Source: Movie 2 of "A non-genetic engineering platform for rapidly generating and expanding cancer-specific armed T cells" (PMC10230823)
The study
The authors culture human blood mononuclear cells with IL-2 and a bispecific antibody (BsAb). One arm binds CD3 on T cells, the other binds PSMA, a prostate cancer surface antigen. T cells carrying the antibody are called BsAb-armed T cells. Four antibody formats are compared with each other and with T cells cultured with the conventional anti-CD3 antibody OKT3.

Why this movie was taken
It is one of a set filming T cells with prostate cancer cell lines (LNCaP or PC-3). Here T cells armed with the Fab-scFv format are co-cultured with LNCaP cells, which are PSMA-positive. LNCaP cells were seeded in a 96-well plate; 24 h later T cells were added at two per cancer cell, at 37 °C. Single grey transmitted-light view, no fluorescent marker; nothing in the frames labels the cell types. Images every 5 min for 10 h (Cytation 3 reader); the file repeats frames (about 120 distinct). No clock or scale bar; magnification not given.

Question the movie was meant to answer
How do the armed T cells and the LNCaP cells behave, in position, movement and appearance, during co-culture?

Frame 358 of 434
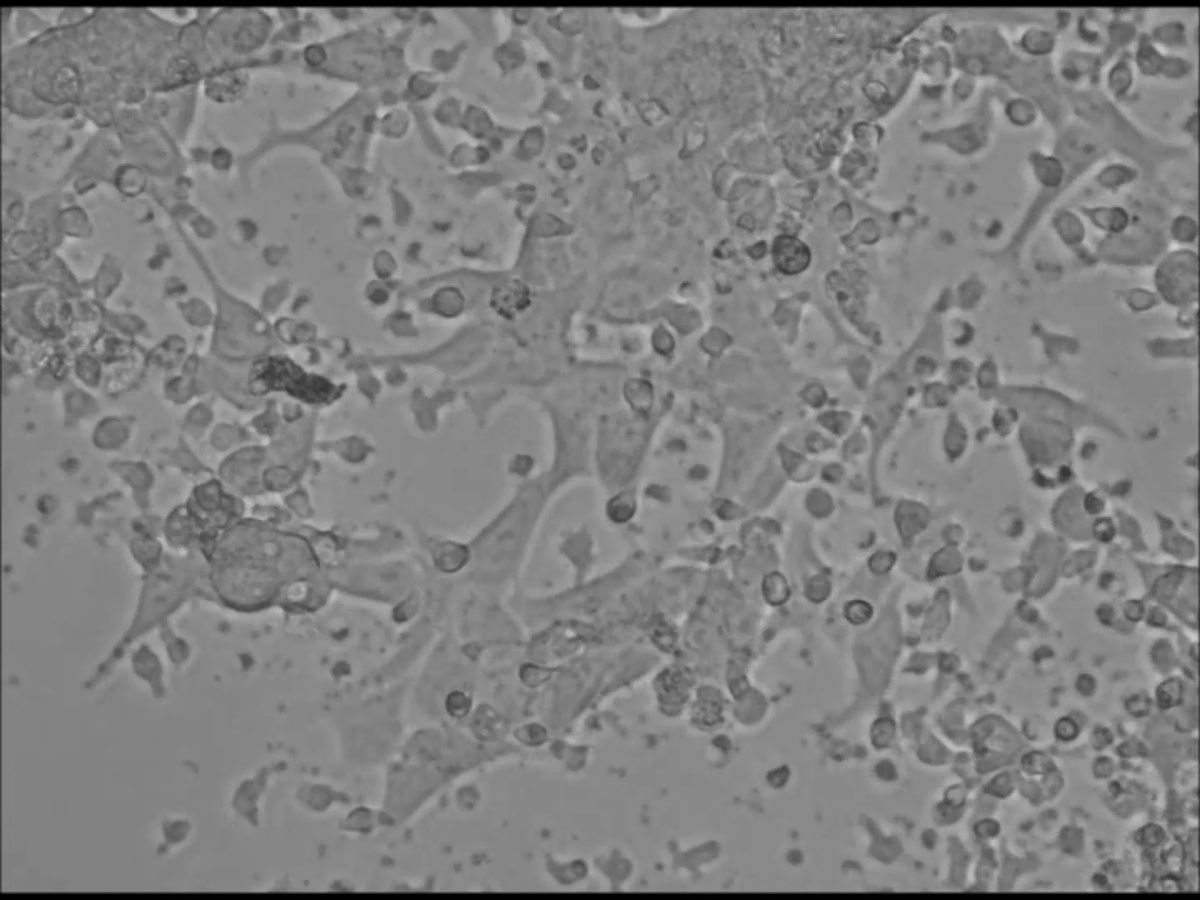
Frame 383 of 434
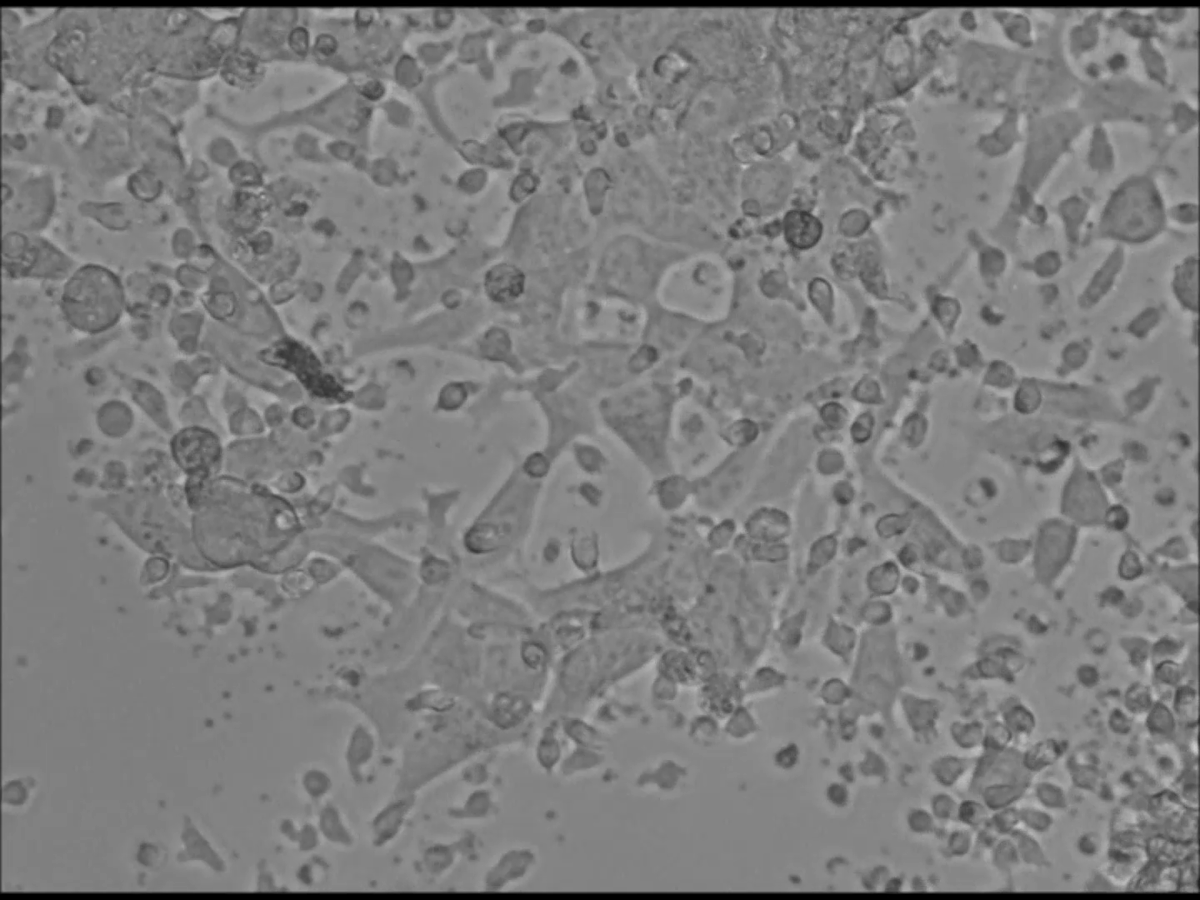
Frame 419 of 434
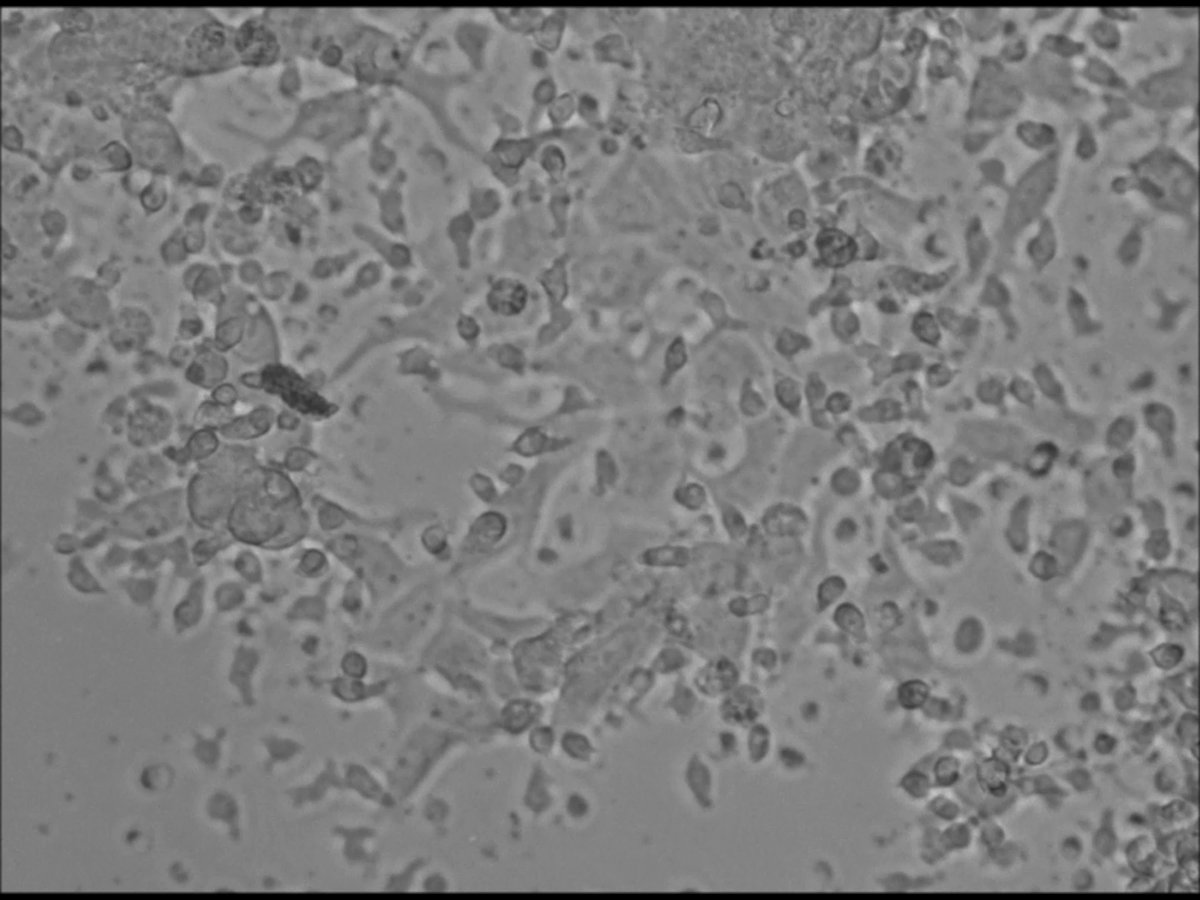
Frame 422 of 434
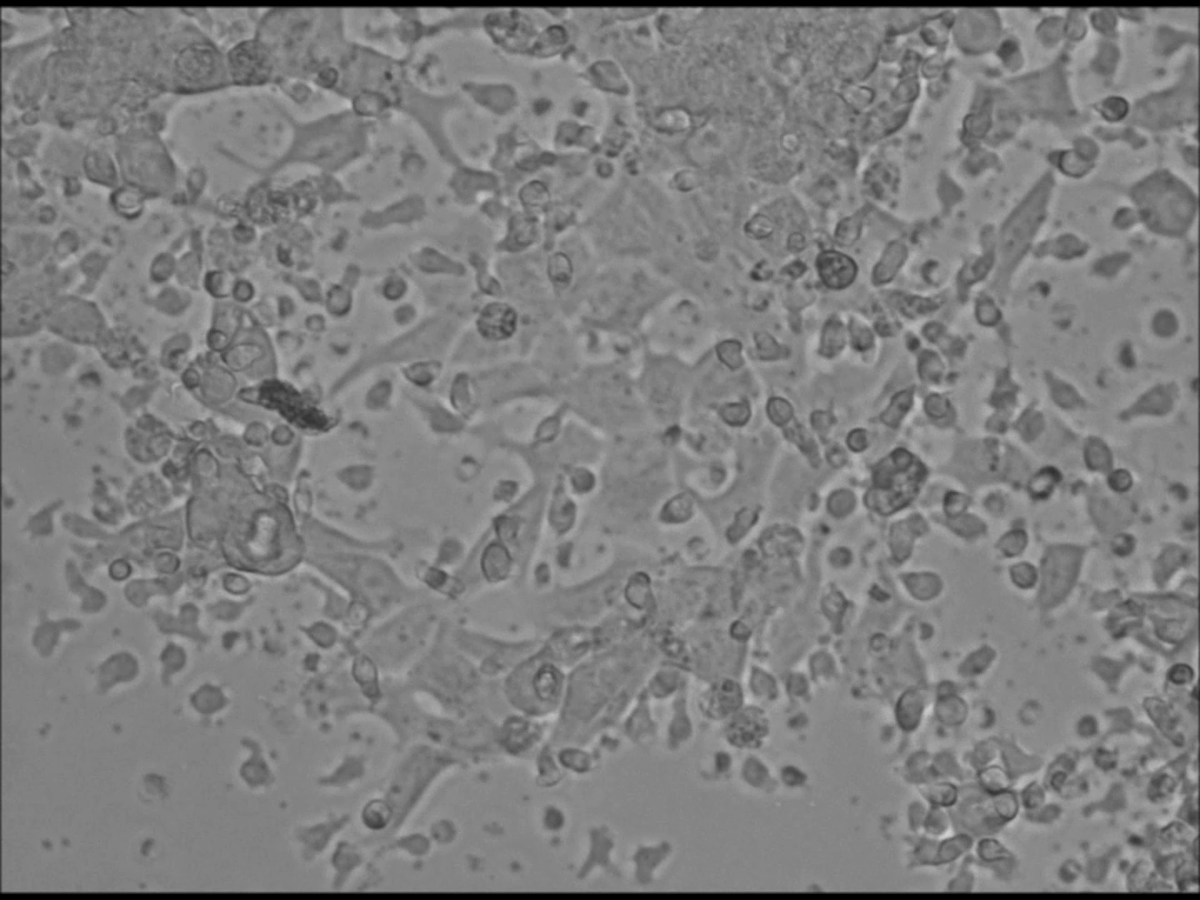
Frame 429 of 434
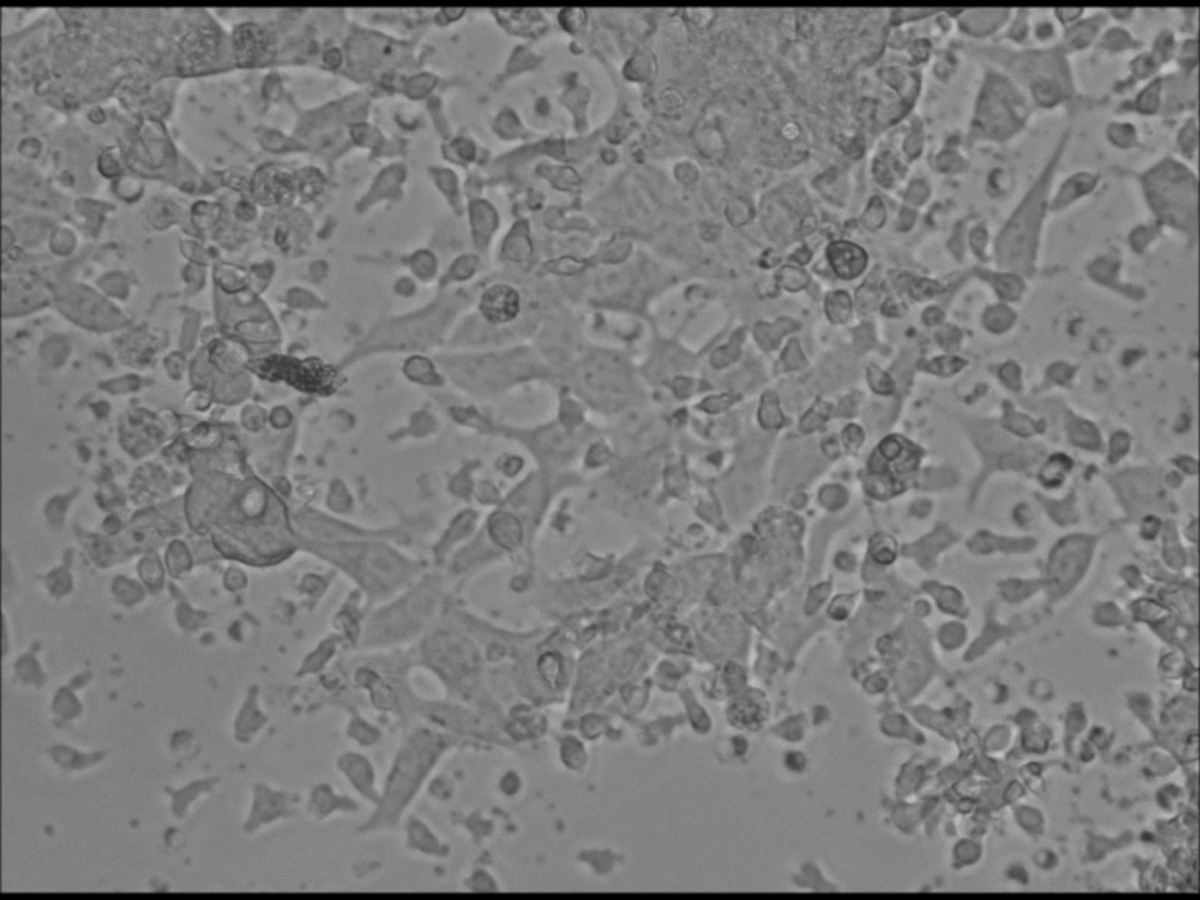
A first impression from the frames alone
Candidate single kill: a spread cell becomes a vesicle-filled ball while adjoining cells keep reshaping. Frames: the cell is long and spread at 383-392 with an oval small cell lying on or against its lower part. It is broad and flat at 404, a cluster of bubbles at 416, and a compact vacuolated mass at 422-429. A neighbouring flat cell extends a process at 429. Known: granzyme-driven death gives retraction, blebbing and condensation, while pore-driven lysis gives swelling. Inference: this is the best candidate for antibody-directed killing. The overlying small cell at 383-392 may be the attacker, with a lag of tens of minutes. Persistent large vacuoles fit a mixed or lytic death as well as apoptosis.

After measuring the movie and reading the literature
Cancer cell dies in apparently antibody-free control
One flat cancer cell pulls in, blisters and becomes a bubble-filled ball within about 45 minutes, but the paper's own figure prints this same field as the control with ordinary T cells, so the event is no evidence of antibody-directed killing.

Cause is untested: there is no death dye, no labelled T cell, no well of cancer cells alone, and the raw well assignment is not available.

What is seen is one cancer cell changing shape in the last hour. At 5 min per distinct image it is spread and tapered at frames 372-390, flat and smooth at 394-397, granular at 401, retracting at 408, round with vesicles at 411, blebbed at 415, and a dense vacuolated ball to 429. Its outlined area roughly halves. Its texture climbs from the bottom 8-13% of patches in its frame to 75-89%, although small cells lying on it at 386 had already raised the value to 62%. Focus and drift do not explain this. Retraction, blebbing and condensation resemble apoptosis (established knowledge). A second, similar event occurs at frames 34-113, so it is not the single death of the movie; I made no exhaustive count.

The proposed cause is not supported. The ovals thought to be attackers have left the cell body by 394, about 30 min before blebbing. This does not clear them, because published lags reach hours, but other small cells touch the target in nearly every image and none can be named.

More important, the paper prints this field as its control. Fig. 3D's OKT3-T column shows it at 3 of 3 time points. At 4 h, 7 of 7 landmarks fit frame 171 to 4.5 px in 1200, the best of 5040 pairings. All three other LNCaP-titled movies of armed cells that I opened (files 3, 4, 5) match by eye the column one label earlier, and file 1 resembles PC-3. That title and figure disagree is shown; that the title is the wrong one is inferred, about 90%. The persisting sheet fits the plotted OKT3-T areas, but those may come from these same images. Supplementary Fig. S6 and file 6 could not be viewed.

The event is therefore best read as background loss: spontaneous, or antibody-independent T-cell killing, for which the 8-20% OKT3-T cytotoxicity leaves room at other ratios and times. Death of adherent tumour cells after repeated brief contacts is published (PMC8410835), and nothing biological here is new. The practical lesson is a warning: this file appears to be the control, not the Fab-scFv condition. The well record would settle the label; a caspase dye and an LNCaP-only well would settle the cause.

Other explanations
1) Antibody-directed kill (first reader), about 7%: needs the title right and the figure column wrong. For: small cells touch the target in nearly every image and two press on it at 408. Against: the figure match; the suspected ovals have left the body by 394, about 30 min before blebbing at 415. That departure alone does not exclude them, since published lags are 1.8 +/- 1.5 h. 2) Antibody-independent T-cell kill, about 35%: Fig. 3A shows roughly 8-20% OKT3-T cytotoxicity, at higher ratios and 16-18 h. 3) Spontaneous LNCaP death, about 50%: inseparable from 2 without cancer cells alone. 4) Mitotic rounding, about 2%: no division; blebs and vacuoles persist. 5) Focus or drift artefact, about 1%. 6) Lytic swelling as the first step, about 5%: area halves. Late vacuoles may be secondary necrosis; a pale disc beside the ball (426-429) may be a bleb or a cell; a ring in the ball (422-429) may be a vacuole or a small cell inside or above. Unresolved.

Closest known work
Nearest opened: PMC8410835 (passages): time-lapse of CTL killing adherent tumour cells; binding-to-death lag 1.8 +/- 1.5 h in MEC-1/OVA, >90% of B16F10 kills preceded by two to nine contacts. Same: death of adherent tumour cells after repeated brief T-cell contacts. Differs: antigen-specific mouse CTL with damage reporters. Left as new here: nothing biological. PMC10230823 (opened, source): same field as OKT3-T control, low control killing plotted. PMC8771540 (abstract only): live imaging of CEA-CD3 engager co-cultures with caspase-3. PMC4011687 (abstract only): CTL kinematics and killing of skin cells. Four searches.

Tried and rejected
Whole-frame texture fraction, meant to separate killed from surviving fields, came out against expectation: main rose 46 to 62%, file 3 47 to 56% despite obvious clumping; it cannot detect the case we can see, so discarded. Attacker tracking judged impractical by eye at 5-min sampling; no tracking was run. No clean isolated death found in the file 3 region viewed. Frames 217-278 show pale swelling spheres on a stalk, a different change, not counted. File 6 (beyond the five opened) not viewable, so the hole-knob LNCaP and unarmed PC-3 labels are unchecked.

